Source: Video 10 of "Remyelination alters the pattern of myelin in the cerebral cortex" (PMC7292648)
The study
The authors use repeated in vivo two-photon imaging through a chronic cranial window over the somatosensory cortex of adult mice to follow oligodendrocytes and single myelin sheaths before, during and after feeding with cuprizone, a copper chelator used to induce demyelination.

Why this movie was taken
It follows one small region in an Mobp-EGFP mouse given 3 weeks of cuprizone diet and then 5 weeks of recovery on normal diet. EGFP (white) marks oligodendrocytes: cell bodies, cytoplasmic processes and myelin sheaths; sheath ends (paranodes) look brighter because EGFP-filled cytoplasm collects there. A node of Ranvier is unlabeled and appears as a short gap between two sheath ends. Images are maximum intensity projections, one region shown at successive time-points named by the printed labels, from "Baseline" to "5 weeks recovery". Pseudocolor is added by the authors: magenta marks two neighboring sheaths traced from baseline, green marks sheaths traced at 5 weeks recovery. Scale bar 15 µm.

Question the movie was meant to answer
What happens to the two traced sheaths, and to the node between them, over the treatment and recovery period?

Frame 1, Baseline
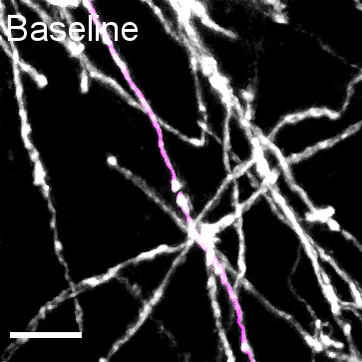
Mature oligodendrocytes in the adult cortex wrap axons in myelin, and here two neighboring traced sheaths are intact, meeting end to end along what is presumably one axon. EGFP driven by Mobp fills the oligodendrocytes, so the axon itself is dark and its course is inferred from the sheaths. The two sheaths end in bright swellings, the paranodes, where cytoplasm-filled loops anchor myelin to the axon. The dark gap of roughly 1 µm between them fits a node of Ranvier, where clustered sodium channels would regenerate the action potential; channels and conduction are not visible here.

Around them, continuous sheaths run in several directions, but one ends in a bright tip with no visible partner. That fits the patchy myelination known from cortical axons, though the partner could lie outside the imaged volume. The bright junction beside the lower traced sheath could be overlapping sheaths or an oligodendrocyte process.

Cuprizone is known to kill mature oligodendrocytes, while precursors survive and can make new ones. The experiment therefore asks whether these sheaths are lost, and whether replacements cover the same stretches of axon and restore the node in the same place. At baseline, I see no clear sign of degeneration along the traced pair.

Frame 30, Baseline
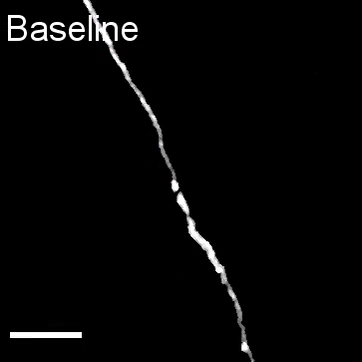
The tissue has not changed: this is still the baseline time-point, and the neighboring sheaths were masked out by the authors rather than lost to demyelination. With them hidden, the two traced sheaths keep the same course, and about 40 µm of each is visible before it leaves the field.

Their facing ends show the node more clearly. EGFP-filled cytoplasm swells into a compact paranode on the upper sheath and a longer one, about 4 µm, on the lower sheath, with a gap of 1 µm or less between them. This arrangement supports the earlier reading of an intact node, though the axon itself remains unlabeled.

The lower sheath stays bright for roughly 12 µm where other sheaths crossed it. That could be cytoplasm, perhaps near where an oligodendrocyte process joins, or leftover signal from overlapping sheaths. The bright spot farther along is probably a cytoplasmic swelling, since no gap beside it marks a second node.

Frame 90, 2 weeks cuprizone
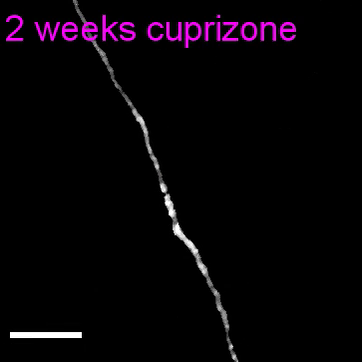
Both sheaths survive two weeks of cuprizone, so the oligodendrocyte or oligodendrocytes supporting them have not yet lost this myelin. Each sheath stays continuous along the same path, with no fragments or bare stretches, and the node persists. Its gap stays just under 1 µm and keeps its distance of about 11 µm from the bend in the lower sheath; variations of about 0.2 µm are below the resolution limit and do not show paranodes retracting.

EGFP dims, and unevenly: between one and two weeks the upper sheath loses about 30% of its signal and the lower one about 10%. A change in window clarity or laser power should dim both alike, so part of this probably belongs to the upper sheath, through reduced Mobp promoter activity or thinning cytoplasm. In other cuprizone work, messenger RNA for myelin proteins falls within the first week, though that may be a consequence of injury rather than its cause (PMC9077942).

The lower sheath keeps a shorter bright stretch at its bend, which favors local cytoplasm there, while part of the longer baseline stretch was probably overlap. The distant swelling at baseline is gone by one week, without a break in the sheath.

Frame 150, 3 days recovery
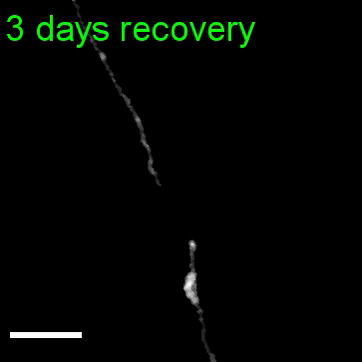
The sheaths degenerate late, mostly after the toxic diet has ended. At three weeks of cuprizone both were dimmer but continuous, with paired paranodes; three days into recovery, the lower sheath has lost its nodal end, opening a gap of about 14 µm. Its remnant thins on either side of a swelling about 6 µm long, fitting myelin ballooning or fragmentation. The upper sheath still ends within 1–2 µm of its old position but is thin and faint, without its bright paranode. The node's flanking structure is therefore gone, mainly through breakdown of the lower sheath.

In another region filmed in this study, old oligodendrocyte cell bodies are still present at three days and keep disappearing over the first recovery week. The same delayed death would explain the late loss here and make the earlier dimming look like a prelude, though no parent cell is visible.

Nodal channels may disperse, but they are unlabeled. The tip of the lower remnant sits on the old course, but its swelling and tail lie about 4 µm to one side. The upper sheath has not shifted, so a displacement of the whole tissue is unlikely; the fragment may have moved locally or left the axon, and its match to the original path is less certain.

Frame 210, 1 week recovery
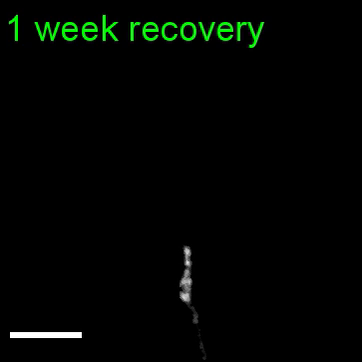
The upper sheath, though the second to break down, is the first to disappear completely: by five days of recovery none of its labeled length, roughly 40 µm, remains, and no replacement has been traced at one week. Surrounding myelin is masked, so this rests on the authors' tracing. This axon stretch has probably been demyelinated, and neither flank of the old node now carries a paranode. Because EGFP fills cytoplasm, the signal could vanish when a dying oligodendrocyte loses its contents, before microglia, unlabeled here, clear the compact myelin.

The lower sheath began to fragment earlier but lingers. Its swollen part persists as an irregular, beaded remnant about 12 µm long, while the tail beyond it thins, fades and becomes interrupted. The swelling therefore did not predict which sheath would vanish first. Different parent oligodendrocytes dying at different times could explain the mismatch, as could a pocket of trapped cytoplasm.

The remnant's signal falls by about 40% from three to five days and then regains part of that by one week without lengthening, which is no clear evidence of regrowth. Its continuity since three days, still off the old course, favors old, degenerating myelin, though a new sheath beginning there cannot be excluded.

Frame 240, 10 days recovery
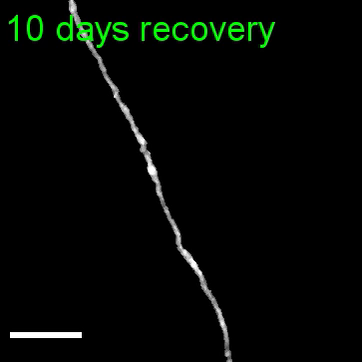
New oligodendrocytes are probably remyelinating this axon: within three days, continuous EGFP-filled myelin covers about 80 µm where only a remnant stood at one week. It retraces the original route, bends included, suggesting that the axon survived and was rewrapped. The beaded remnant is gone, and the new myelin runs about 4 µm beside its last position, so regrowth from it looks unlikely.

The speed fits other work in mouse cortex, where replacement sheaths reach their final length soon after they start to form (PMC7525521). Mobp-driven EGFP switches on only as the cell matures, so wrapping may have begun before one week, unseen.

The node is not restored. Myelin runs unbroken, if dimmer, across its former site. A bright swelling lies well short of that site, about 20 µm from the lower bend where the old gap stood 11 µm from it, and a second swelling sits another 6 µm away. One sheath may span the old node, or the brighter swelling may be a growing sheath end that overlaps its neighbor and hides any gap. The bright bend farther down has no gap either and is probably pooled cytoplasm or overlap.

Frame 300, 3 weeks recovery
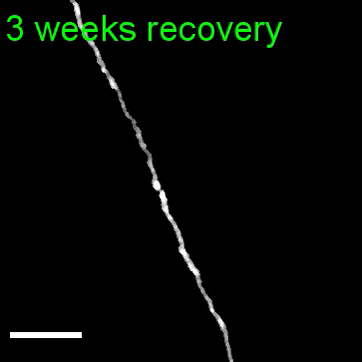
Two new sheaths now meet end to end, so the remyelinating axon has probably regained a node. At three weeks, two compact bright swellings flank a gap of 1 µm or less, the paired paranode pattern seen at baseline. This weakens the earlier possibility of one sheath spanning the region.

The node does not return to exactly the same point. It lies about 17 µm from the lower bend, against 11 µm before, so if that bend belongs to the axon the junction has been set up roughly 6 µm away. That agrees with other work in mouse cortex, where only 16% of nodes reappeared at their original site on continuously myelinated axons (PMC7525521).

The junction matures gradually. At two weeks the swellings seen at ten days have given way to a thick, bright stretch about 10–12 µm long, with no gap. Its far end has advanced 4–5 µm toward the lower bend, and the gap then appears about 2 µm back from that point. Growing ends probably overlapped or held abundant cytoplasm, then adjusted their lengths; the thinner, dimmer upper flank at three weeks fits withdrawal of an overlap, though projection could hide a gap earlier.

In other work, paranodes help cluster sodium channels, but neither channels nor conduction are visible here. The bright bend persists without a gap, favoring local cytoplasm.

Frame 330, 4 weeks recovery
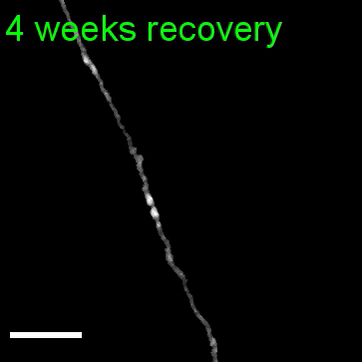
The new node persists, which supports lasting remyelination over a passing contact between growing sheaths. The paired paranodes still face each other across a gap of about 1 µm. The gap is dim rather than fully dark, as expected for one near the resolution limit. Both sheaths remain continuous, with no beading or bare stretches like those that accompanied degeneration.

The junction is probably still being refined. The lower paranode has shortened from about 4 to 2.5 µm, so cytoplasm is now concentrated at the sheath's tip. The gap lies 2–3 µm closer to the lower bend and about as much farther from a small side stub on the upper sheath, while stub and bend keep their distance. The upper sheath has therefore probably extended while the lower one retracted; simple drift or tilt would not move the node between two fixed landmarks. The move leaves the node about 4 µm from its pre-treatment position.

EGFP dims along both sheaths, including the bend, to about half its three-week level, while the paranodes stay comparatively bright. New sheaths elsewhere in this study also start bright and dim over weeks, so maturing myelin that sheds excess cytoplasm would fit, though imaging conditions could contribute. With both sheaths intact, the dimming alone does not suggest renewed injury.

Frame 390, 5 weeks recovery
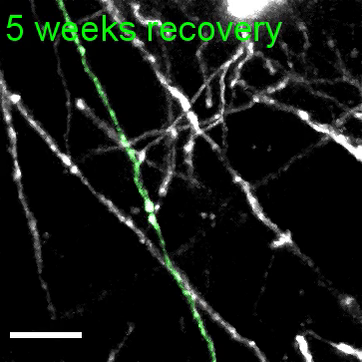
The remyelinated node holds: at five weeks two sheaths still meet at paired, EGFP-filled paranodes with a gap of about 1 µm, close to the baseline width. The upper paranode is rounder. The node has moved only about 1 µm relative to the side stub on the upper sheath, so its position is settling. Both sheaths remain continuous although their EGFP signal has fallen by a further third or so, while the paranodes stay bright.

The surrounding myelin, unmasked again rather than newly formed, suggests a source for the upper sheath. An oligodendrocyte cell body lies nearby, and one of its thin processes appears to end on that sheath about 11 µm from the node, exactly where the side stub sits. The cell is probably the parent. A similar stub was already present at two weeks, so this attachment may date from early remyelination, although projection could create a false contact and this view does not show when the cell arose. The lower sheath's parent is unclear.

A neighboring sheath runs along the lower bend, so overlap may explain more of the earlier brightness there than I suggested. Sheath continuity and a node-like gap have recovered; conduction remains untested.

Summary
Oligodendrocytes wrap cortical axons in separate sheaths, and the unmyelinated gap between two facing sheath ends forms a node of Ranvier. At baseline, two sheaths met at bright paranodes across a gap of about 1 µm. Both lasted through three weeks of cuprizone, although EGFP dimmed, more in the upper sheath. Breakdown became obvious after withdrawal: by 3 days of recovery the lower sheath had lost about 14 µm at its nodal end and the upper one was faint. By 5 days the upper sheath was gone, and at 1 week only a beaded lower remnant, about 4 µm off the old course, remained with a thin, interrupted tail. Delayed death of injured oligodendrocytes is the likely cause; it is visible in another region of the study, but no dying cell was seen here. By 10 days, continuous myelin had returned along the original route, probably from new oligodendrocytes rewrapping a surviving axon. The junction was still thick at 2 weeks, resolved into paired paranodes around a narrow gap by 3 weeks, shifted by 2–3 µm by 4 weeks and persisted at 5 weeks.

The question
Both traced sheaths are lost and replaced, and a node-like gap returns in the same neighborhood but probably not at the same point. The movie answers clearly for sheath structure: the pair is present through 3 weeks of cuprizone, reduced to one remnant at 1 week of recovery, rebuilt by 10 days, and paired again from 3 to 5 weeks. It answers only partly for the node. Measured against the bend in the lower sheath, the new gap lies about 6 µm from the old one at 3 weeks and about 4 µm at 4 weeks. This assumes that the bend belongs to the axon; identity of the unlabeled axon is likewise inferred from its route. Other work found most nodes repositioned after replacement (PMC7525521). Sodium channels and conduction are not visible. New sheaths are much more likely than recovery of the originals, but their parent cells were not followed, and intermediate time-points show only the myelin the authors traced.

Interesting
1. The sheaths vanish asynchronously: the lower breaks first, swells and lingers, while the upper fades without obvious swelling and is the first to disappear completely. They may have had different parent cells, or axonal activity may affect breakdown. I am confident of the timing, not the cause. Tracing each sheath to its soma while imaging labeled microglia would test this.

2. The new junction passes through a gapless stage (10 days to 2 weeks) before a node appears. A bright end advances 4–5 µm, and the gap then forms about 2 µm back from it. Competing sheath ends may overlap, then retract. Confidence is moderate, since projection could hide a gap. Daily imaging with two-color oligodendrocytes, followed by Caspr and sodium-channel staining, would test it.

3. The new node keeps moving after it forms: between 3 and 4 weeks it shifts 2–3 µm away from a side stub on the upper sheath and toward the lower bend, then slows. At 5 weeks a process from a nearby oligodendrocyte appears to meet that stub. One new sheath may lengthen at its neighbor's expense. Confidence is moderate, because the stub is faint at 3 weeks. Full three-dimensional stacks with a labeled axon would test it.

